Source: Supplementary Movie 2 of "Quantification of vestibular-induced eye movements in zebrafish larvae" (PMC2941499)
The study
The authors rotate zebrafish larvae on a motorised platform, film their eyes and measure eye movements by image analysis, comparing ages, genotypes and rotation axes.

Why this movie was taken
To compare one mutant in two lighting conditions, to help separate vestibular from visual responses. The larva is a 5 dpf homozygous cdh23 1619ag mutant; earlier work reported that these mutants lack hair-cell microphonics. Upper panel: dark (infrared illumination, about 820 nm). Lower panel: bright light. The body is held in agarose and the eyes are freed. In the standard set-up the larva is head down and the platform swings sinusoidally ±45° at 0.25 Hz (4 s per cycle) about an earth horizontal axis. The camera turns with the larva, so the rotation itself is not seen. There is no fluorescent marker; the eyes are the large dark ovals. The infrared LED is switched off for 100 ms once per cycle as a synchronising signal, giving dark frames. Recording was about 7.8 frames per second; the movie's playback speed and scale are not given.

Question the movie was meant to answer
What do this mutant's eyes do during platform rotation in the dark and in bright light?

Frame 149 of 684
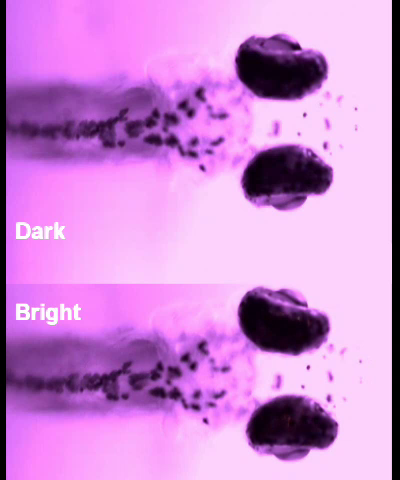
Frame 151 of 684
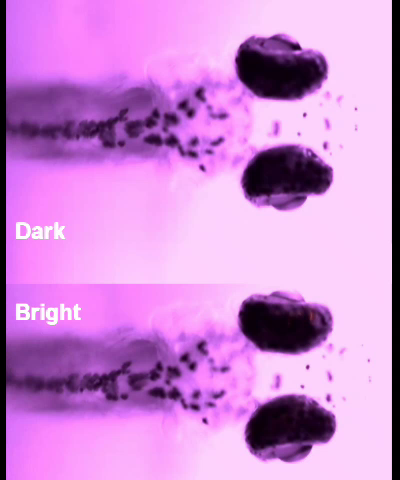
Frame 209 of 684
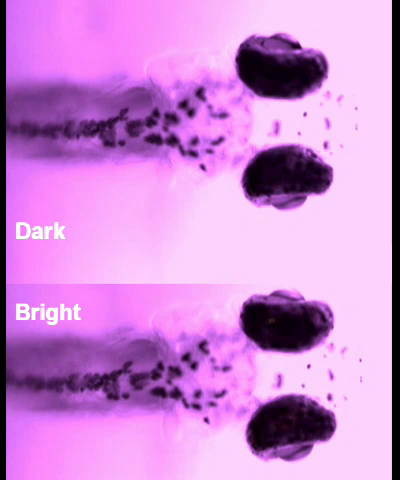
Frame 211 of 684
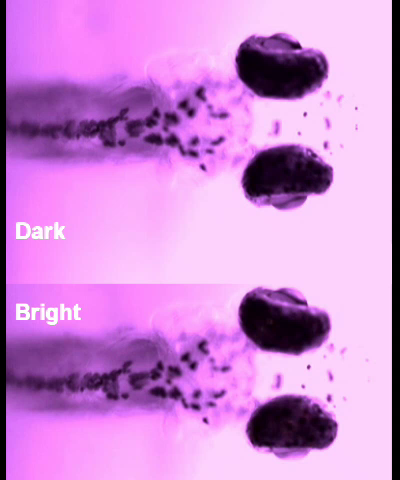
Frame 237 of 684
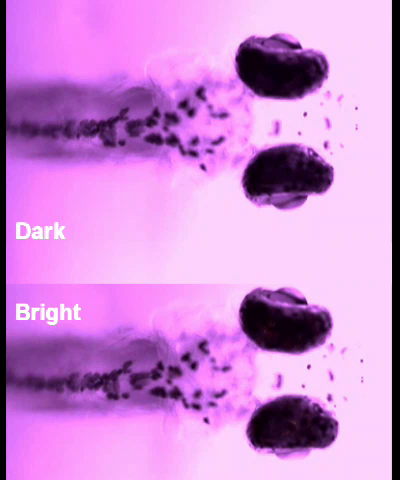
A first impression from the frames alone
A small eye rotation in the dark recurs with the platform cycle and is larger after the first cycle. Seen: the first eye (the one with more lens exposed at the start) turns by under about 1° in cycle 1. It turns by about 2° near 129-149, 4-6° in 247-271, 4° in 367-395, and about 3° in 485-507 and 605-645. The partner turns the opposite way by about 2-3°. Direction and timing match the much larger turn in bright light. Known: cdh23 mutants were reported to lack microphonics, so no tilt response is expected, and 820 nm is meant to be invisible. Inference: the drive could be residual or tip-link-independent transduction, infrared vision that improves as the retina dark-adapts, or a non-vestibular tilt cue. The growth over cycles fits dark adaptation or a change in arousal better than a fixed residual vestibular gain. The angles are small, near the measuring error, and come from one larva. Part of the third-cycle turn was a quick step, which could be a small saccade.

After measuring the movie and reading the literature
Balance-mutant fish's eyes still follow tilting in "dark"
In one zebrafish larva whose balance organs should be silent, both eyes still swing by a degree or two in time with the rocking platform under infrared "darkness"; the cause is untested, with faint vision the leading guess.

What drives this movement was not tested: the paper has no movie of a mutant on a still platform, blinded, or under longer-wavelength light. What follows is one larva, two eyes, six cycles.

A cdh23 mutant should be blind to tilt, because its hair cells are reported to give no microphonics. The paper says such larvae do not move their eyes with the platform in infrared darkness.

In this movie they do. Both eyes swing at the platform frequency, about 1.4° (upper) and 0.9° (lower), with phases in 5 of 6 cycles within about 10° and the sixth, after a twitch, about 50° away. Cycle 1 is small (0.37° and 0.26°) and cycles 2-6 are larger, though not steadily. Head rotation is 0.01° and snout rotation 0.15°. Masking quick steps leaves 0.85° and 0.71°. The first reader was right on movement, timing and growth, but the eyes turn the same way in the image, as in gaze following. On the raw angle the peak is barely above slow drift.

What causes it? Yaw timing cannot say: mutant dark, mutant bright and wild-type dark share nearly one phase. Form helps a little. The one wild type also rolls its eyes in opposite senses (ratio change 0.135); the mutant shows 0.010 with no projection on that phase, where a shrunken reflex predicts 0.02-0.04. This argues against residual otolith drive, but weakly, because the same measure is unstable in bright light. Against vision, the dark ratio change is opposite in phase to the bright one, and the two dark eyes differ 1.6-fold. Larvae avoid 860 nm and the zebrafish optomotor limit is near 840 nm, so 820 nm is not safely dark. I put faint vision at about 42%, residual otolith drive 22%, mechanical or fluid effects 16%, other cues including the flash 15%, chance 5%.

The paper partly shows it. By eye, Fig 6A's dark trace has bumps one cycle apart and Fig 5A's six-larva mean ripples; the text calls the response absent. Against a general effect, Fig 6B's and 5B's scores lie near or below zero, though drift lowers such scores.

The consequence is modest. The wild-type reflex is far larger and has a tilt part, so the main conclusion stands. For this larva, "no dark movement" is not accurate, and if vision proves to be the cause, the argument that cdh23 larvae exclude vision in infrared would weaken. Decisive tests: light beyond 950 nm, blinded mutants, a still platform with the flash, and a patterned fixed surround.

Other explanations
1. Residual or tip-link-independent otolith drive, about 22%. FOR: same yaw phase as wild type; the mean cdh23 ratio trace in Fig 5A (n=6 larvae) also ripples with the cycle, in step with wild type. AGAINST: no wild-type-like tilt component in this larva, by a weak test; microphonics reported absent.
2. Passive mechanical or optical effect (gravity on freed eyes, fluid-drop wobble), about 16%. FOR: a later paper warns that wobbling medium can mimic eye movement; head image shifts 0.45 px per cycle and snout rotates 0.15°. AGAINST: snout rotation is 6-10 times smaller than the eyes'; movement grows about fivefold while the stimulus repeats; a quick step occurs.
3. Another cue (skin or neck pressure, motor vibration, the once-per-cycle LED flash), about 15%. Untested and not excluded.
4. Chance drift and saccades, about 5%. AGAINST: narrow velocity peak, aligned cycles, survives step masking. FOR: weak raw-angle peak.
Growth: dark adaptation, arousal and eye position cannot be separated. Bright amplitude itself varies 1.7-6.6° between cycles, so growth favours none of them.

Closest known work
NEAREST, PMC2941499 (opened): same experiment; plots the ripple but states no response. What is left as new: the cycle-locked yaw is measured, in one larva, and its lack of a wild-type-like tilt component noted.
PMC6261574 (opened in part): larval zebrafish avoid 860 but not 960 nm; same sense, swimming rather than eyes.
PMC8334835 (opened in part): optomotor threshold near 840 nm in 3-5 cm zebrafish; motion vision, not larval eye movement.
PMC3654927 (opened in part): low but real near-infrared sensitivity in adult zebrafish.
PMC13091498 (opened in part): horizontal OKR large, vertical OKR small, vertical VOR large; basis of the yaw-versus-tilt test.
PMC6113563 (opened in part): later tilt-reflex assay; warns of medium wobble; no cdh23 in passages returned.
PMC7874208, PMC6974483 (opened, word searches): no cdh23 eye-movement data in passages returned.
PMC5709317 (not opened, abstract only): reverse-polarity currents in transduction mutants; a lead for rival 1.
The searches made found no report of cycle-locked cdh23 eye movement in infrared.

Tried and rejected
Chance drift (spectrum, phase, step masking). Head rotation (0.01°, snout 0.15°). Thresholding artefact (independent registration agrees). Timing as a test of vision v balance: rejected, since wild-type dark, mutant bright and mutant dark share about -127 to -140°. "A small copy of the bright response": holds for yaw only; the ratio component is reversed. Growth as dark adaptation: not established. Identity with Fig 6A's larva: not proved. With the strict 0.5° mask too few bright points remain after frame 525 for a usable fit (15.0° and 0.09°); with the looser mask five bright cycles were fitted.

